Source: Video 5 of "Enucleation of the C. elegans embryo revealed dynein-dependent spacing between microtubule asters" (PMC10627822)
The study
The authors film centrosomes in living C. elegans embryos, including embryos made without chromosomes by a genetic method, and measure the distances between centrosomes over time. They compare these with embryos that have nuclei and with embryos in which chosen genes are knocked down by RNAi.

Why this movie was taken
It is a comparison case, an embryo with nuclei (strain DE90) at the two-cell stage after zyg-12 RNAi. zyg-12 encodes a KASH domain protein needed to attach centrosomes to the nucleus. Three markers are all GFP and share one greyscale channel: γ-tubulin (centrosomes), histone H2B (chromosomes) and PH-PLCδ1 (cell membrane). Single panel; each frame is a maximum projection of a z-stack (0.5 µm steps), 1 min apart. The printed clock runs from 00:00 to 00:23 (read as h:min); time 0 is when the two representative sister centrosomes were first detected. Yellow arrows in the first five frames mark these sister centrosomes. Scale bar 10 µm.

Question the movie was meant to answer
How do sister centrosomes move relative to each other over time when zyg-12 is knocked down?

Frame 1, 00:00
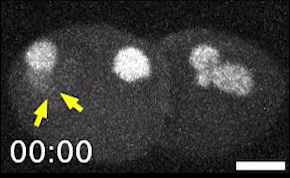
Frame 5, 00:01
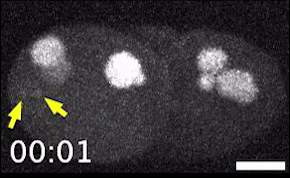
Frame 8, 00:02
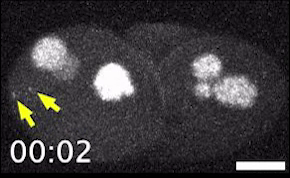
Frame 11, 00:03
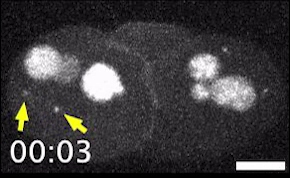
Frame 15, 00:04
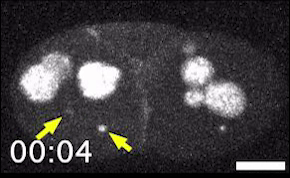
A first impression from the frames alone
The contents of the arrowed interphase cell may turn as one swirl, which would account for much of the 'independent' motion. Seen: the faint body orbits the outer nucleus in one sense. It lies below it at 00:00, below and inward at 00:01-00:02, inward at 00:03, up and inward at 00:04 and above it at 00:05, roughly 160 degrees in 5 min by eye. In the same sense, the outer nucleus moves down along the outer end, the inner nucleus moves outward along the upper side, and its bud turns about 40 degrees between 00:03 and 00:04. From 00:03 to 00:05 the brighter centrosome runs along the lower side and up beside the cell contact. Inference: one circulating flow gives opposite motions on opposite sides of a cell. The roughly 10 µm shared shift of the sisters at constant spacing (00:03-00:04) could then be advection, not paired dynein pulling, and Note 1's argument against a flow holds only for a local one. The first two minutes fit poorly, because the sisters drift outward then. Centrosome displacement after zyg-12 RNAi may thus partly report cytoplasm, while sister spacing remains meaningful.

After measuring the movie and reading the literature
Nuclei briefly turn; whole-cell swirl not supported
In one worm embryo whose centrosomes cannot hold on to nuclei, the nuclear bodies of one cell turn in the same direction for about two minutes, but in the same period the centrosomes travel two to five times farther than that turn predicts, so a single swirl of the cell's contents does not explain their movement, and its cause remains untested.

The decisive experiments are not in this material: no zyg-12 embryo here also lacks dynein, GPR-1/2 or myosin, and cytoplasmic movement could not be measured, because texture does not persist across one minute although the method recovers an imposed shift. Everything below rests on one embryo.

The striking part of the observation is real. A faint chromatin body goes round the outer nucleus by 161 degrees in five minutes, in one sense. Between 00:03 and 00:04 the inner nucleus's bud turns about 45-50 degrees in the same sense, and the outer nucleus slides down the cell's outer end. But the inner nucleus first sinks toward the cell middle, and the line joining the nuclei first turns the other way. All objects share a sense in only two of six steps, 00:03-00:05.

Does that turn carry the centrosomes? A turn plus shift fitted to the nuclear bodies predicts 2.0 and 2.6 µm at 00:03-00:04; both sisters move about 10 µm. One minute earlier it fails; one minute later it gives the bright sister's direction but half its distance. During the 10 µm shift the sister axis turns 3 degrees while the satellite turns 60. In the same minute the posterior cell's pair also moves 8 µm toward the cell contact, past nuclei that move about 2 µm. So in 2 of 2 cells centrosomes outrun nuclei. One common rigid swirl is not supported; a vortex with different speeds in different places is not excluded.

What does move the centrosomes is inferred. Joint centring of detached centrosomes is published for zyg-12 zygotes lacking cortical pulling. Three measurements go against simple centring here: the bright sister moves around the cell centre rather than toward it, both sisters move outward for the first two minutes, and the posterior pair continues toward the contact. Centrosomes tracked in other movies, with or without dynein, reach only about 3 µm per minute, so neither drift nor pulling at 10 µm per minute has a match there. A longer gap between 00:03 and 00:04, and motion in depth, cannot be excluded.

The paper uses the movie only for sister spacing, and Fig 2B skips these minutes. It says flow occurred only at the one-cell stage and reports myosin flow late in mitosis without dynein. Rotating cortical flows in dividing early embryos are known. What is left is a brief, unexplained same-sense turn of nuclear bodies in one cell.

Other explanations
1. One whole-cell swirl carries everything (first reader). For: all objects share a sense in 2 of 6 steps; free-centre fits 0.79 and 0.92; bright sister moves tangentially. Against: opposite nuclear-line turn at 00:00-00:02, angular speeds of about 15-103 deg/min about the cell centre, fixed sister axis, P1 shift. A non-rigid vortex with different speeds at different places is not excluded. As main cause of the sister shift about 0.15.
2. Moving asters drag nuclei and cytoplasm, so flow is a result. For: nuclei and centrosomes move most in the same minutes. Against: untested. About 0.35, compatible with the best explanation.
3. Residual cortical or shape flow after first cleavage, in both cells. For: contact and furrow change shape at 00:00-00:04; cortical rotation is known in dividing cells (PMC7394549, PMC6803361); both pairs move toward the contact. Against: centrosomes pass slower nuclei. About 0.25 as contributor.
4. Satellite rolls locally round its nucleus. For: 23-25 deg/min at 00:00-00:02 while the nuclear line turns the other way. About 0.5 for the early orbit.
5. Embryo roll or stage drift. Against: outline nearly fixed, satellite swings in x as well as y. Below 0.05.
6. Longer real gap at 00:03-00:04. For: displacements and P1 nuclear radii jump there. Against: regular clock. About 0.1; it would lower the speeds but not the mismatch between nuclei and centrosomes.
7. Motion in z seen in projection: not excluded.

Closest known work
Nearest: PMC5838244 (opened in passages). zyg-12(ct350); goa-1/gpa-16(RNAi) zygotes: detached centrosomes move jointly to the cell centre. Same: joint shift of a detached pair. Differs: one-cell stage, cortical force removed; there centring is shown, here it is inferred.
PMC10627822 (source, opened): myosin flow moves centrosomes in dhc-1 late mitosis. Differs: stage, dynein status.
PMC7394549 (opened in passages): chiral counter-rotating cortical flow in AB during cytokinesis. Same: rotation in early blastomeres. Differs: cortex, dividing cell.
PMC6803361 (opened in passages): cortex rotation in compressed dividing zygotes; cites work in which spindle and nuclei most likely rotate too. Differs: stage and axis.
PMC7759381 (abstract opening only): asters and organelles move together in frog extract.
De Simone 2016, Malone 2003, Schonegg 2014 and Bolková 2016: seen only as citations, not opened.
Left as new: the same-sense turn of nuclear bodies in one interphase AB cell, n = 1, cause unknown.

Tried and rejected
Background texture matching to measure flow: most real 1-min matches did not exceed mismatched patches (two of twelve did, near nuclei or contact, not usable as flow), although an imposed shift on the same frame was recovered at 0.9-1.0. Flow is therefore unmeasured, not absent. Satellite fit failed at 00:07. Dim sister at 00:05 too weak (z 2.1), left out; at 00:04 (z 3.2) kept because the authors arrow it. P1 spot identities uncertain, so only the midpoint is used. Bud unusable after 00:04. Automatic spot lists in V4 and the left of V6 were unreliable. My first draft put aster-driven movement at 0.75 and stressed centring; I lowered it because the bright sister moves tangentially and P1's pair keeps going toward the contact.

